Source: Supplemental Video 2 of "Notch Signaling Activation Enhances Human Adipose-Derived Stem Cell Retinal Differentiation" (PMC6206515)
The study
The authors take stem cells from human abdominal fat (adipose-derived stem cells, ASCs), treat them in culture with noggin, Dkk-1 and IGF-1 to push them towards retinal cell types, and test how raising or lowering Notch signalling changes this.

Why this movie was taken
It is the negative control of a functional test. These ASCs did not get the induction factors; they were kept in DMEM/F12 with 10% serum, 3 days in low-attachment dishes and then 21 days on Matrigel. At Day 24 they were loaded with the calcium dye Fluo-4 AM (green, brighter when intracellular calcium rises) in calcium- and magnesium-free saline. 1 mM glutamate was added and confocal imaging started immediately, through a 20x objective. Single panel. The methods give one image per second for 5 min; the file has about 252 frames, so the exact match to real time is unsure. No clock or scale bar is printed.

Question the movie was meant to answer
Does the calcium signal in these uninduced cells change after glutamate is added, and if so, when, in which cells and by how much?

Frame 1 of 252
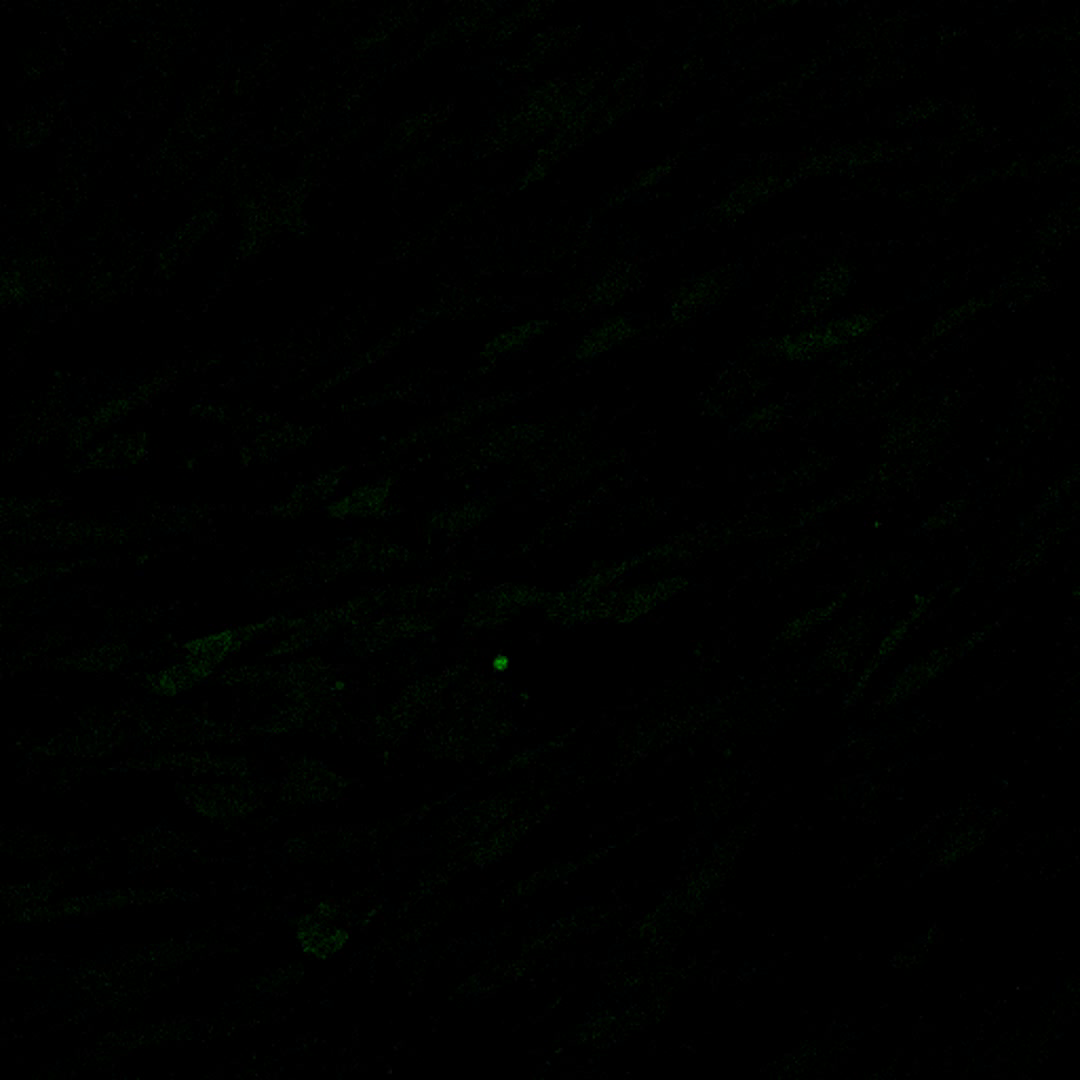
These uninduced adipose-derived stem cells have kept a mesenchymal, fibroblast-like form: faint, elongated bodies lie roughly parallel, as expected of a confluent stromal layer. Esterases inside the cells cleave Fluo-4 AM and trap the dye, which brightens when it binds calcium. Cells normally hold cytosolic calcium near 100 nM by pumping it out and into the endoplasmic reticulum.

Glutamate tests whether they have receptors that break this rest. In neurons, ionotropic receptors admit calcium directly or through depolarisation, while group I metabotropic receptors release it from the reticulum through IP3. With no calcium added to the saline, influx should be small, so any rise here would probably draw mainly on stores, and a missing response would not exclude glutamate-gated channels.

Most cells now appear to be near rest, with dim, grainy Fluo-4 signal. A few spindle cells are modestly brighter, which could reflect higher calcium, more dye or greater thickness in the focal plane. The small, compact, brightest body is probably a rounded, dying cell or dye-filled fragment; a larger rounded cell also stands out. Because glutamate was already added, this frame is the earliest reference, not a true pre-stimulus baseline.

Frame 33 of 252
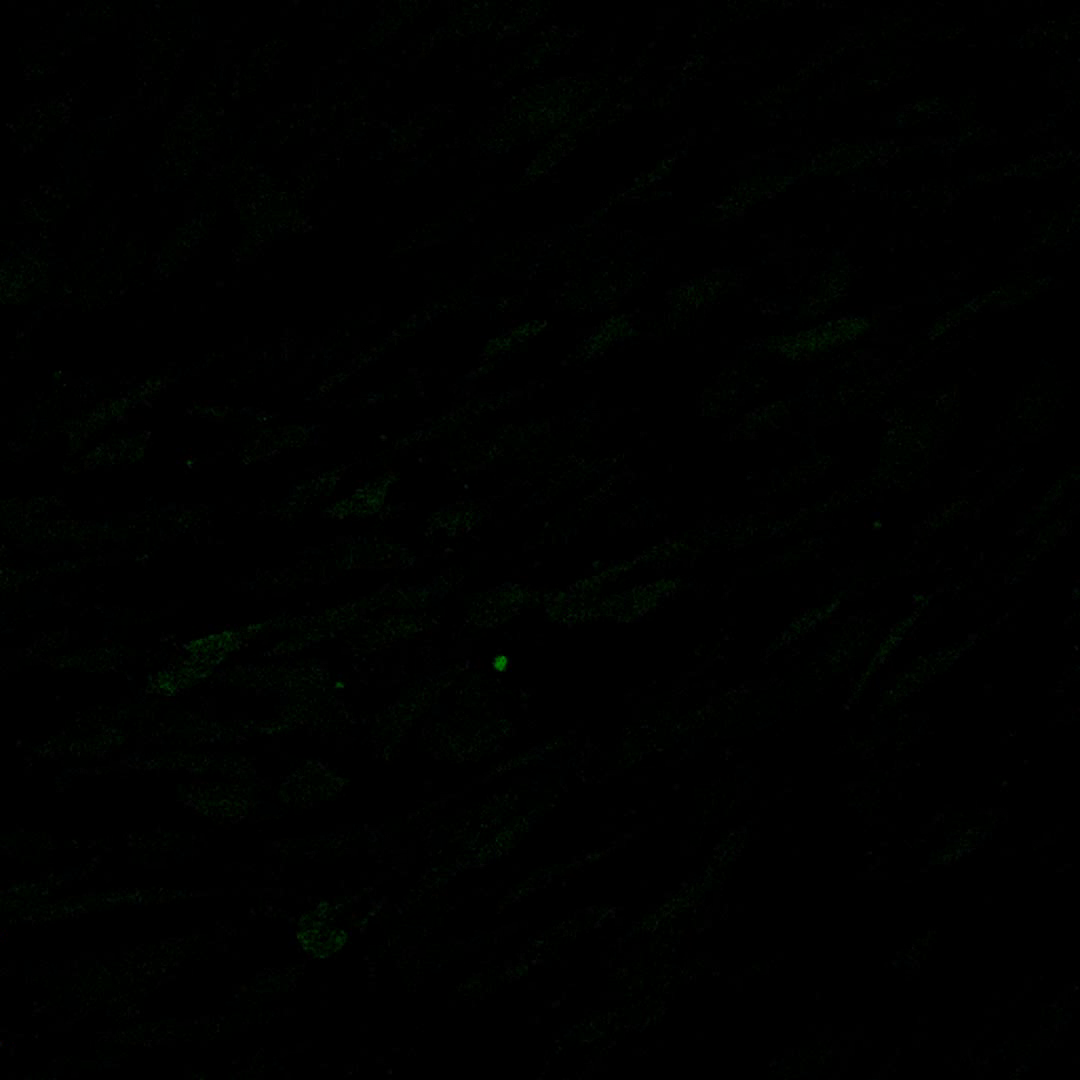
The stromal cells stay at rest through roughly the first half-minute after glutamate. No cell shows a Fluo-4 rise that stands out from frame-to-frame flicker, and no wave of calcium passes between neighbours. The same spindle cells remain the modestly bright ones, so their signal more likely reflects dye content, thickness or a steady calcium level than a response to glutamate.

In cells with group I metabotropic receptors, IP3-driven store release usually shows within seconds to tens of seconds of agonist arrival. Its absence here suggests that these cells have few such receptors, or do not couple them strongly to their stores, although slow mixing of glutamate could still delay a response. Human mesenchymal stem cells can also oscillate spontaneously, but none visibly does so here. The signal is dim enough that small or very local rises could be missed, and a spike finished before recording began would also go unseen.

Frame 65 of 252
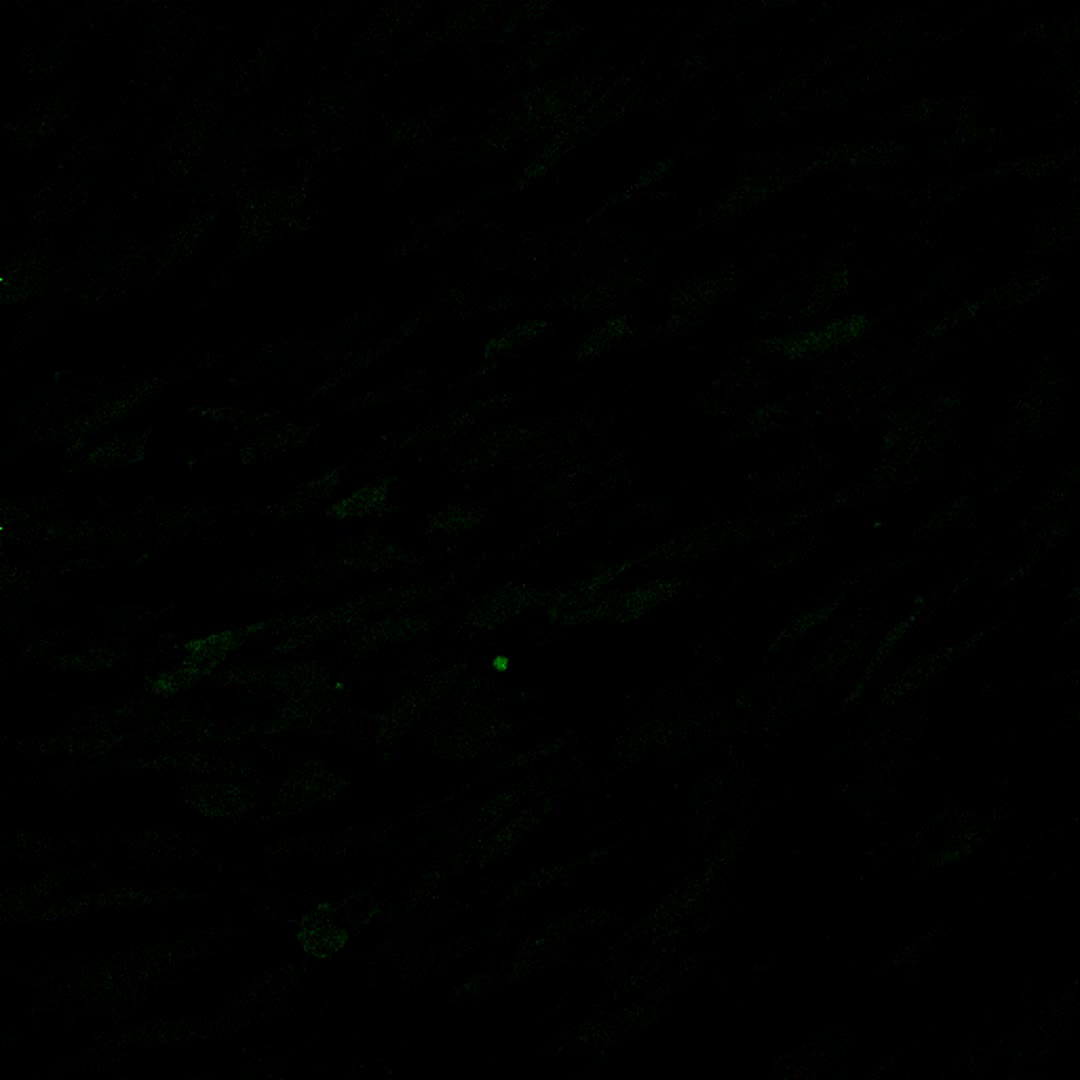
The stromal cells are still at rest about a minute after glutamate: no cell shows a Fluo-4 rise that holds beyond the flicker, and the same spindle cells and large rounded cell remain the brighter ones. The rounded cell looks slightly dimmer, but this is close to the noise. If real, it could come from bleaching, dye loss or a small focus shift as easily as from falling calcium.

The longer silence weakens slow mixing as an explanation, since 1 mM is far above what most glutamate receptors need and even partial mixing should probably suffice by now. It fits cells that lack effective coupling from glutamate to store release. Two other explanations remain: calcium-free saline can gradually drain the reticulum, leaving less to release, and poor dye loading could hide a response. A later agonist known to release stores, such as ATP in many mesenchymal stem cells, would help separate these.

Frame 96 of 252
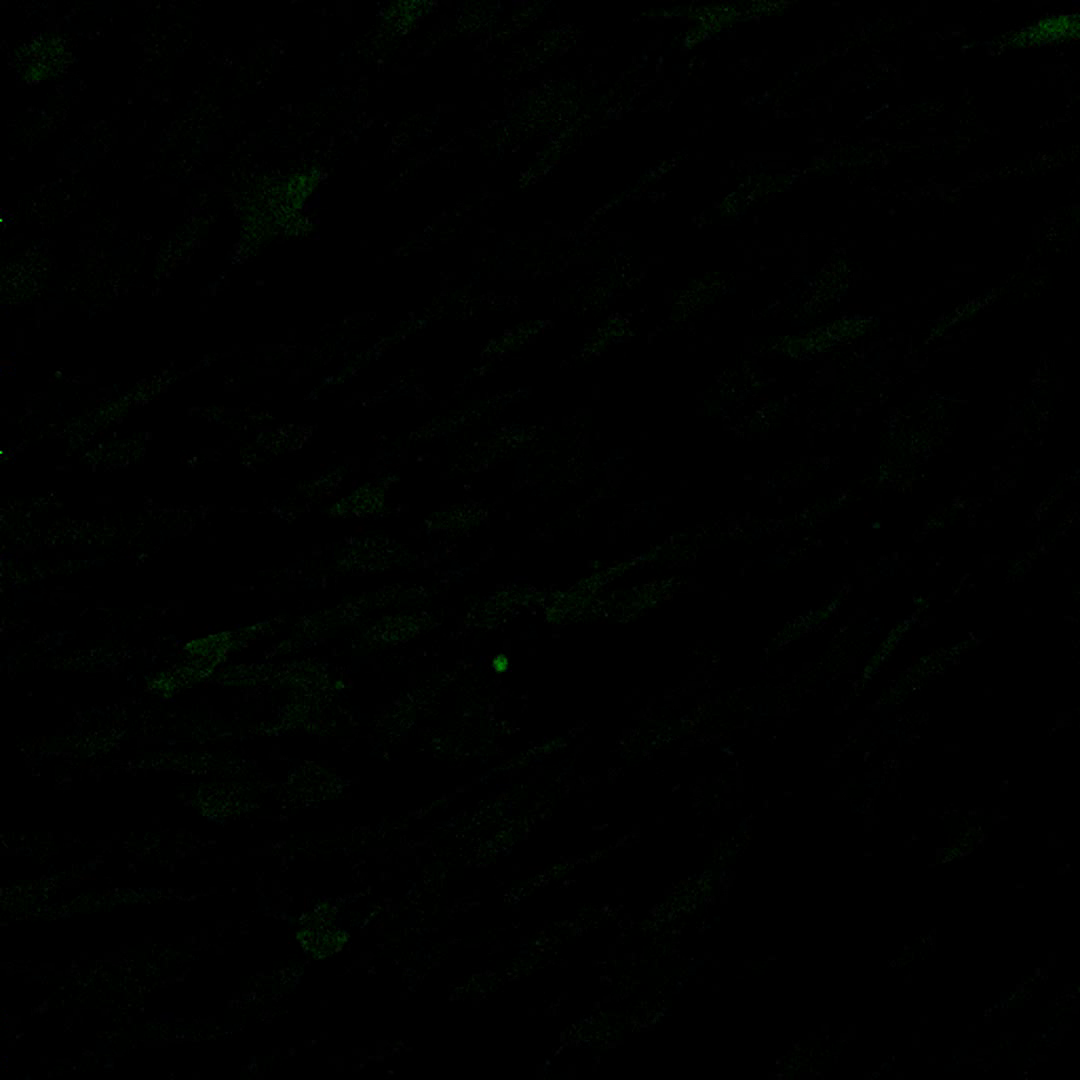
About a minute and a half in, some stromal cells leave rest. Fluo-4 first jumps in a cell at the upper right edge, at frames 89–90. A small cell in the upper left corner and one at the upper border follow at about 93, another border cell at 95–96, and by 96 a broad, polygonal cell that was barely visible before. With little calcium outside, the rise is probably release from the reticulum.

The quiet layer changes slightly too: from about frame 78, several cells left of centre brighten by up to a quarter while some to the right dim. Such mixed, small changes look more like a slight focus shift than calcium, and cannot explain the many-fold rises at the border. Any link to a fluid disturbance is a guess.

The polygonal cell is brightest at its upper right end, which could mean calcium is spreading from there, or that this part is thicker. Most responders so far lie along one side, as a slow front of glutamate, or of ATP released by disturbed cells, could produce. Human adipose stromal cells do release stored calcium to ATP, through phospholipase C (PMC6298923). My earlier view that slow mixing was unlikely, and that these cells lack coupling to stores, now looks premature. Glutamate itself is not yet proven as the trigger.

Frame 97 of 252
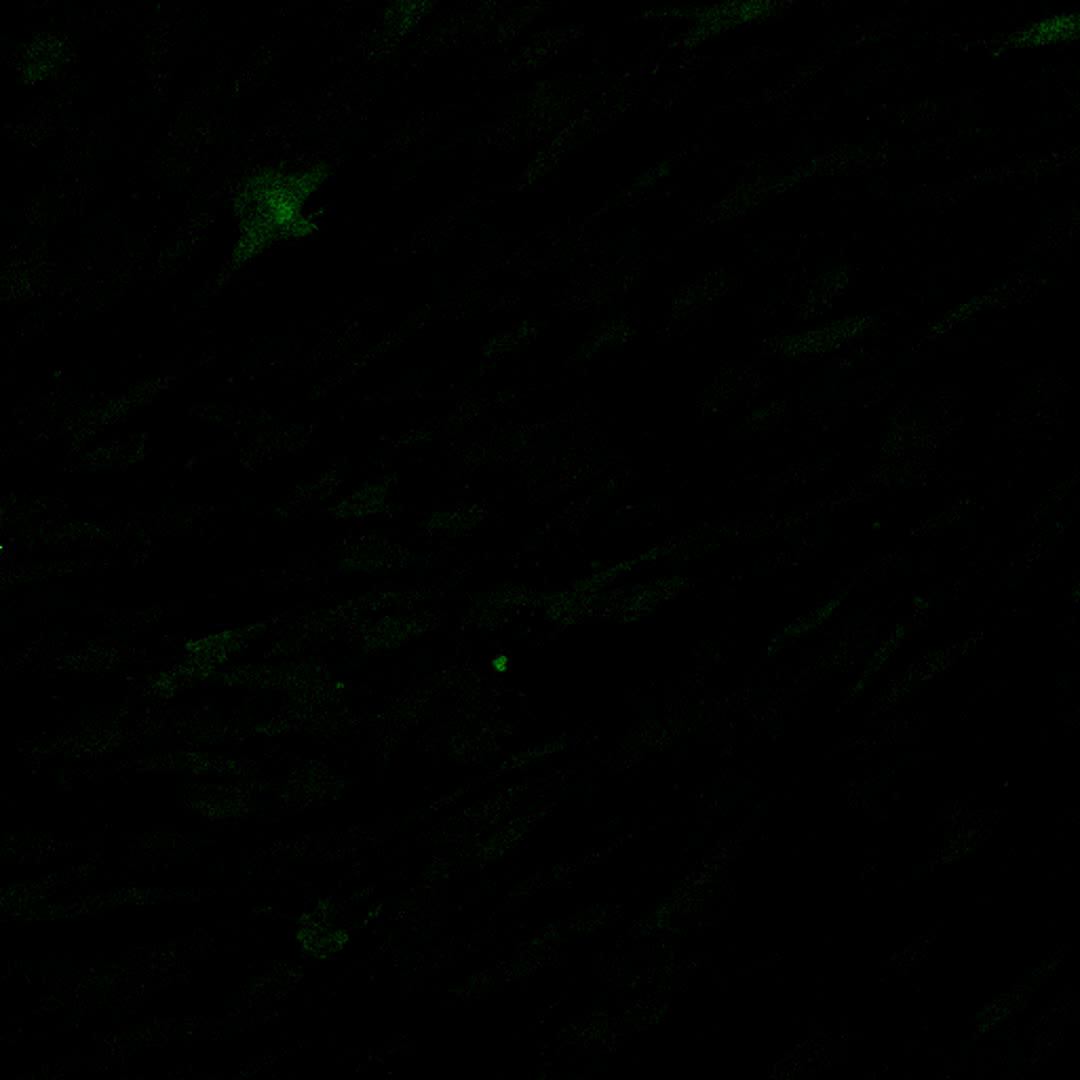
The polygonal stromal cell now carries a calcium rise through its whole body. One frame ago, Fluo-4 was strongest in its upper right arm. That arm gains only a little more now, by less than half, while the middle of the cell and the opposite, tapering arm brighten about threefold. This shift weakens thickness as the reason for the earlier bright end and favours a wave that began there.

Crossing most of a cell in about a second fits regenerative release: calcium freed by IP3 receptors sensitises neighbouring receptors on the reticulum, so the signal renews itself rather than fading as it diffuses. The central peak probably lies over the nucleus, where the cell is thick and calcium enters through nuclear pores. Dye in short, thin processes on the right edge also becomes visible.

The brightened cells along the upper border stay up. A spindle cell near the lower right corner, with only a trace one frame ago, now brightens as well, at nearly the same moment as the polygonal cell and on the opposite side of the field. That weakens a front arriving from the upper border. No neighbour touching the polygonal cell has followed, so direct gap-junction spread is not evident yet.

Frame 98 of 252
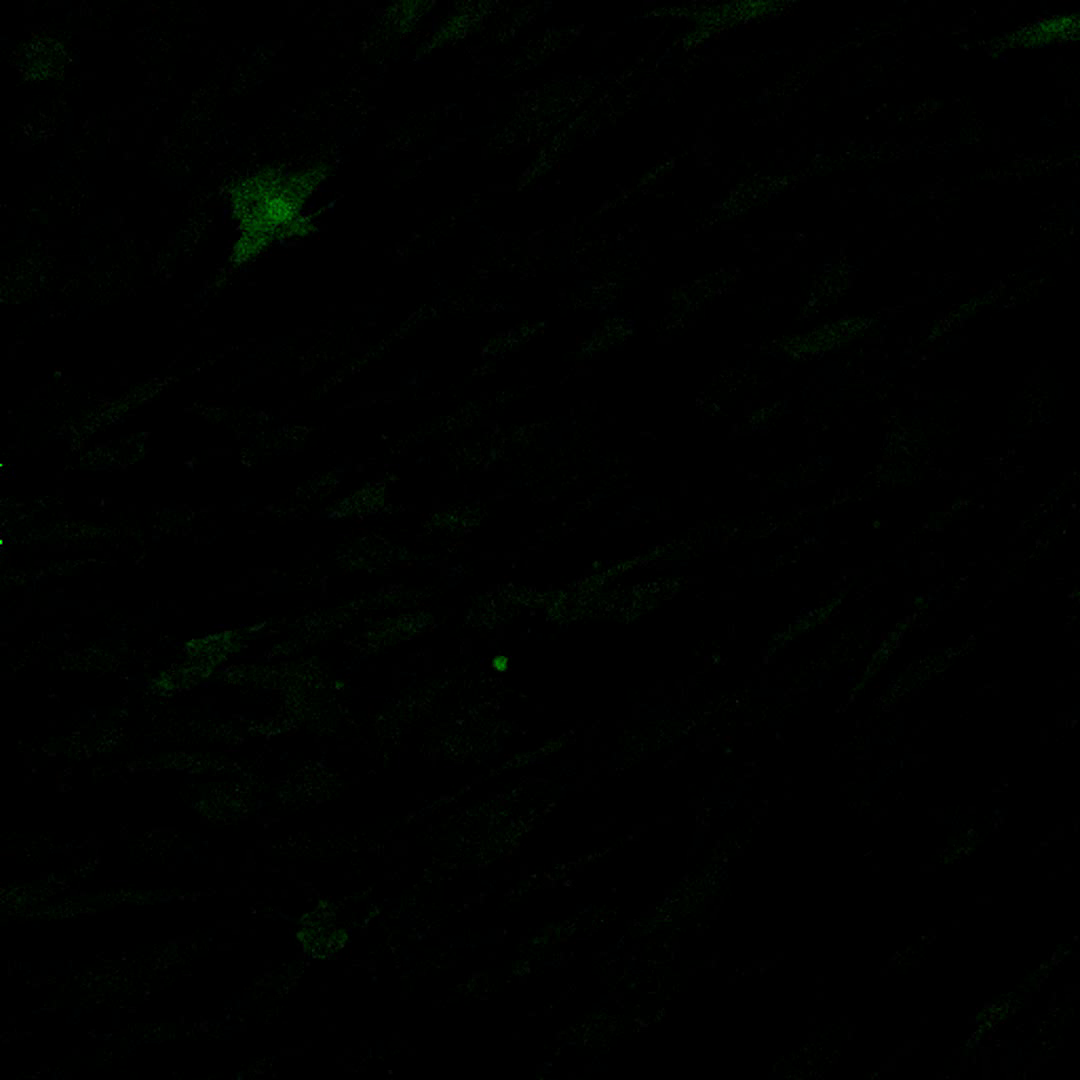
The calcium wave has now reached the far side of the polygonal stromal cell. Fluo-4 nearly doubles in the lower, tapering arm and rises by about half along the left side, while the upper right arm, where the rise began, stays level. The far side is thus still filling two frames after the first bright end, so my "about a second" for the crossing was too short; two to three seconds fits better, if frames are one second apart. That pace is still consistent with IP3 receptors relaying release along the reticulum.

The brightest region has become a rounder disc, which strengthens its reading as the nucleus, filled through its pores; Fluo-4 can also fluoresce more strongly there. A thin process on the right is now visible farther out, probably as calcium reaches it.

An elongated cell at the upper border brightens about threefold in this one frame and seems to be joining. The spindle cell near the lower right corner fills further along its length, so a second wave is travelling within a cell far from the first. Cells touching the polygonal cell stay near rest, so its own wave still appears confined within its membrane.

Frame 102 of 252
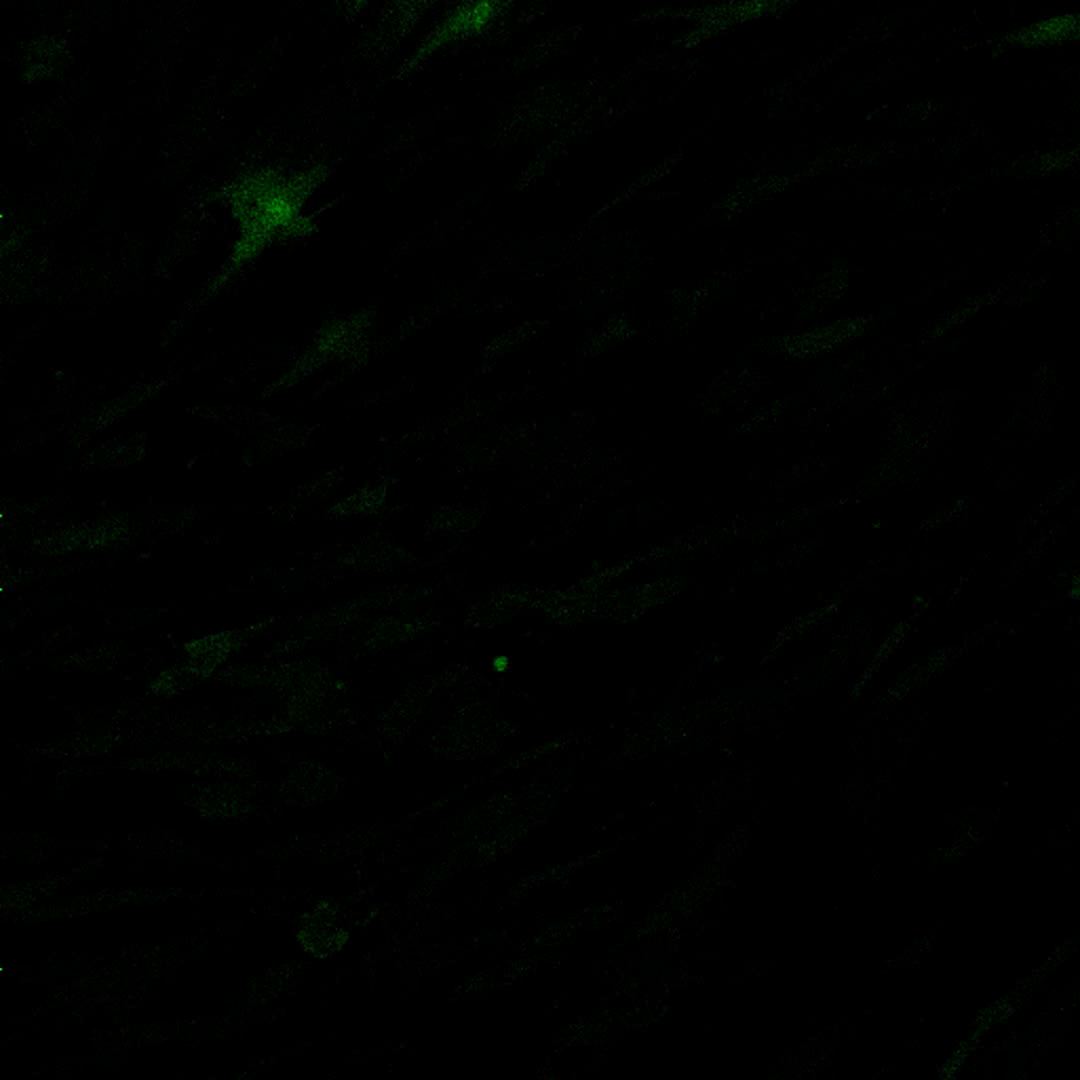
The calcium response is recruiting more stromal cells, each on its own delay. The elongated cell at the upper border reaches its full rise at frame 99. A cell below the polygonal one then lights up, from a faint patch at 99 to most of its body by 102, and a cell near the left edge follows at 101, its signal lengthening both ways by 102. Dimmer rises begin at about 100–101 in another left-edge cell higher up and in two cells at the right edge, one high and one about halfway down. The spindle cell near the lower right corner has filled to its lower end by 100. These local starts favour store release spreading inside each cell.

The order has no clear direction, since opposite sides of the field respond within a few frames of each other. That argues against a single advancing front and fits a stimulus reaching the whole field at about the same time, which each cell answers after its own delay, or several local sources of ATP. The gap between the newly lit cells and the polygonal one appears dark, although unresponsive cells or thin processes could bridge it unseen.

In the polygonal cell, Fluo-4 is still climbing in the thin end of the tapering arm at 102, so my two-to-three-second crossing applied only to the body. Calcium probably travels more slowly in this thin process. The putative nucleus stays brightest, and most cells elsewhere remain near rest.

